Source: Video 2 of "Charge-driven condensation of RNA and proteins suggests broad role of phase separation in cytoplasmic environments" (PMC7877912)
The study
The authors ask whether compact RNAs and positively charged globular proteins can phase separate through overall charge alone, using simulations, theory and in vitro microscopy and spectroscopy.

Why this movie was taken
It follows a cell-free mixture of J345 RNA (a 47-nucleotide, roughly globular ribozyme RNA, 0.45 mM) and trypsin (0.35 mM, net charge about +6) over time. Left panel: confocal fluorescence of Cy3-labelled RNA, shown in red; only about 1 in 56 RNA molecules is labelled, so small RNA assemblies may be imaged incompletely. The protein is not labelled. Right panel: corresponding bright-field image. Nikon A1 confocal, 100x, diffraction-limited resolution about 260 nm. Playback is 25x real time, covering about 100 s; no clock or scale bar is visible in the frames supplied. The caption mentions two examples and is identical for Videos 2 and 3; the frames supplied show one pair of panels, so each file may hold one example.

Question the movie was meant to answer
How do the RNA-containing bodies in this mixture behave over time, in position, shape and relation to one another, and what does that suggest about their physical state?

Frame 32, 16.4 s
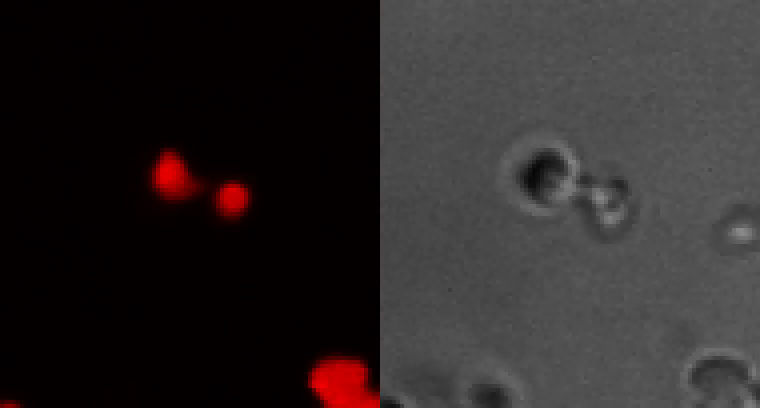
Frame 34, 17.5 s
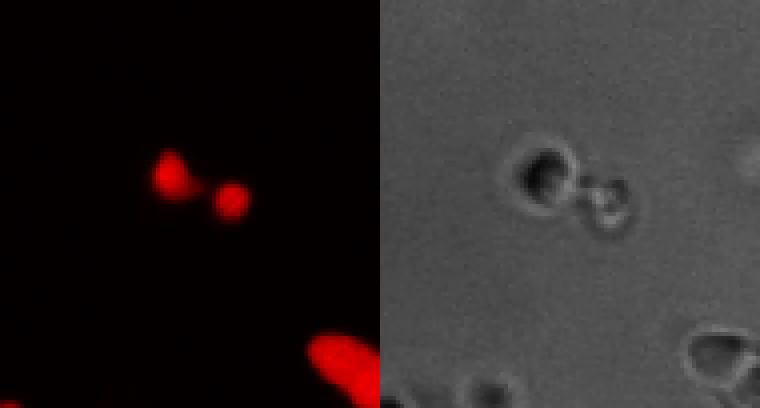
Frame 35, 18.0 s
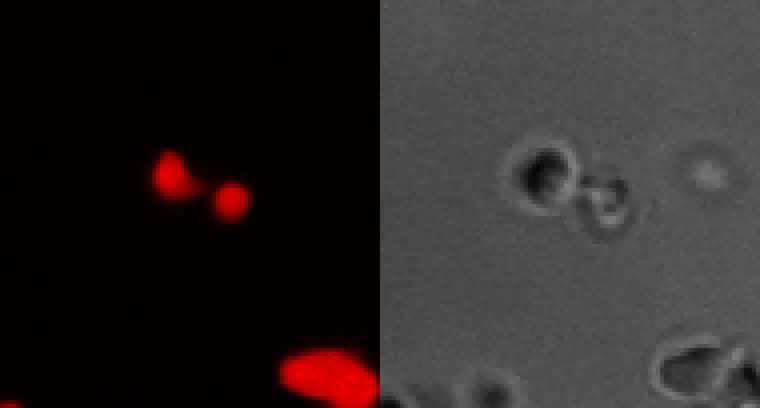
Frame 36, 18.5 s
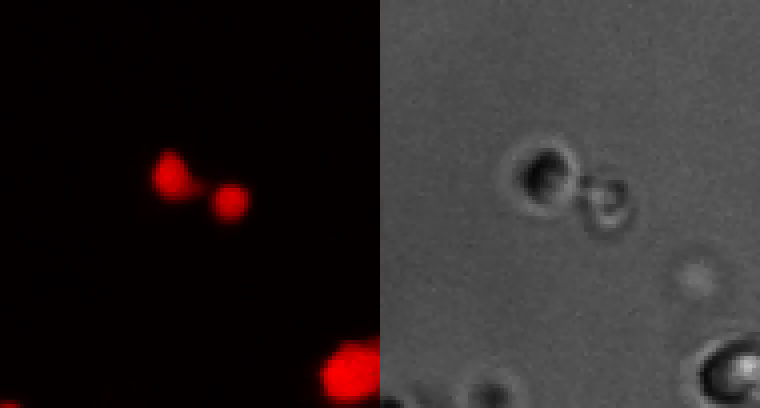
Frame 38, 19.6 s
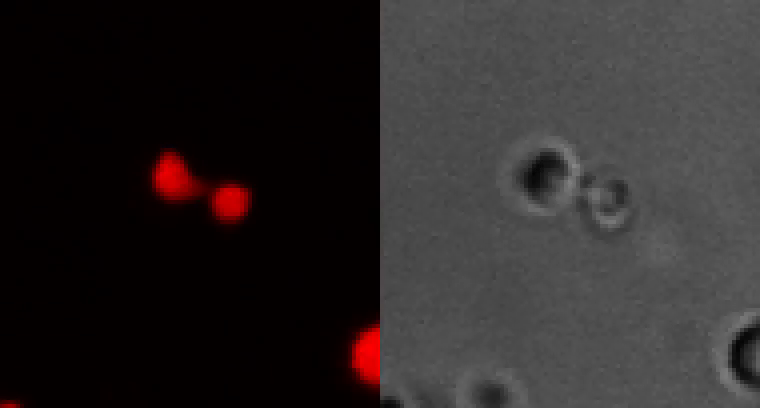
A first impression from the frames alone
The neighbour approaches at nearly constant speed for about 80 s, starting before a clear neck and not slowing as the shape becomes round. Across the contact sheets the neighbour's Cy3 centre moves along an almost straight line in time from about 16 s to 97 s, while the main body's centre barely moves. Capillary relaxation of a Newtonian droplet pair normally decelerates: deformation decays roughly exponentially near the sphere. A constant rate instead suggests that something else sets the speed, such as contact-line friction on the glass, retraction of a viscous tether under steady tension, or a yield-like or viscoelastic dense phase. Positions were read by eye, and growing defocus may shift the late Cy3 centre, so the linearity is provisional.

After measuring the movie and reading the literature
Droplet drawn into neighbour at near-steady speed
In one of two filmed mergers an RNA-protein droplet is drawn into its stationary neighbour at nearly the same average speed until the pair is almost round, but the second pair clearly slows and the cause is untested.

Two tests the interpretation needs cannot be run here: there is no z-stack or view of a contact line, and no merger away from glass. The cause of the steady speed is therefore open.

What is seen is a small RNA-protein droplet joining a stationary one and being drawn into it for over a minute. Its Cy3 centre moves along a nearly straight line in time at -0.75 displayed px/s, and independently the bright-field rim moves 50 px at -0.67 px/s. The steadiness is real on average: the rim travels at -0.63 px/s in mid-course and -0.66 near the end. It is not strict. A quadratic beats a line, and elongation shrinks faster around 84-93 s and then slows again in the last seven seconds, by 0.67 px/s [0.53, 0.81].

The claimed start before a neck is not supported. From frames 32-45 the inner fluorescent edge advances while the outer edge stands still: the visible section is growing. The outer edge moves inward as the Cy3 bridge strengthens from 24% to 48% of the neighbour, frames 39-51. Late Cy3 is also unsafe, because settled droplets all dim and one shifts its centroid by about 16 px; the rim is the better witness.

Steadiness to the end holds in 1 of 2 mergers. Video 3 has a steady middle stage, then its rim slows from 1.12 to 0.49 px/s.

A steady middle stage is ordinary for a viscous liquid: Hopper's solution for equal cylinders holds speed within about 15% from 90% to about 55% of contraction. But this does not explain all of Video 2. The theory predicts strong slowing by aspect ratio 1.19, and with a realistic radius it misses the elongation by 3.8 px, against 1.6 for a line. That model is two-dimensional, equal-sized and free of walls, so the mismatch does not show that the material is non-Newtonian.

In both mergers the far rim fails to retract, which fits attachment to glass and added drag. Against it, no contact line is imaged, halos grow with defocus, and Video 3 slows under apparently similar conditions. A yield-like phase is weakened by the nearly round end state and Video 3; a tether by continued motion after the bridge thickens.

The paper shows merging and reads it as liquid behaviour, without a time law in the text or figures examined; Figure 4M matches the Video 3 pair. The nearest opened work is PMC8514506 on condensate fusion rates. What remains is one merger with an unusually long steady stage, worth repeating with z-stacks on passivated glass.

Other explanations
1. Contact with glass sets or prolongs the steady stage (about 35%, overlaps the best explanation). For: far rim does not retract in 2 of 2 mergers; Video 2 outlasts free-drop theory. Against: no contact line is seen; Video 3 slows although also apparently settled; its unequal sizes already favour asymmetry, and growing halos mask retraction. 
2. Free Newtonian coalescence alone (20%). For: steady middle stage and Video 3 slowing. Against: Video 2's late speed and failed fixed-radius fit. 
3. Height or focus change distorts the apparent speed (20% as the main cause of the missing slowdown). For: all settled Cy3 fades, Cy3 section growth early, settled droplet centroid shift. Against: the rim moves 50 px in bright-field with reference spots nearly still. 
4. Yield-like or viscoelastic dense phase (12%). For: long steady stage in Video 2. Against: a nearly round end; same mixture in Video 3 slows. No rheology. 
5. Tether under steady tension (5%). For: thin early bridge. Against: bridge reaches 71% of neighbour brightness by frame 69, and motion continues. 
6. Stage drift or flow (under 2%): reference spots do not follow.

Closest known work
Nearest opened: PMC8514506, fusion of condensates, including lysozyme ones, set by viscosity, interfacial tension and shear relaxation. Same: merger kinetics; differs: optical traps and measured rheology. 
PMC10044877 (opened): DNA droplets fusing on BSA-coated glass, aspect ratio well fitted by an exponential. Same: imaged merger; differs: no long steady-speed stage in passages read. 
PMC11145189 (opened): adhesion and spreading of condensates on glass, with passivation; supports plausibility of glass drag but does not show it here. 
PMC13183982 (opened): probe-driven fusion with rapid bridge growth, then slower relaxation and wetting. 
PMC4892276 (abstract only): viscous glass-droplet sintering. 
Left as new: one Video 2 merger whose rim speed does not fall from mid-course to near-roundness. Hopper and Pokluda equations came from established knowledge, not papers read.

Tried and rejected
My own first reading, that Video 2 clearly slows as it rounds and that simple liquid theory accounts for it, was narrowed by a check: slowing is only from a late peak, and fixed-radius Hopper fits badly. The earlier agreement of Hopper time constants (23 and 19 s) is not used, because those fits needed amplitudes (15-18 px) well below the measured radii. Cy3 peak-finding was unstable. The dark mask before frame 109 covered only the main body. Video 3 halo segmentation was noisy. Free-end-point fits often ran to bounds. Video 3 Cy3 elongation law fits in a check had rms 10-11 px for every law and separate none. In a check Video 3 Cy3 length preferred a curved law (1.3 against 2.2 px), whereas its bright-field length did not separate Hopper from a line that stops (1.14, 1.10).

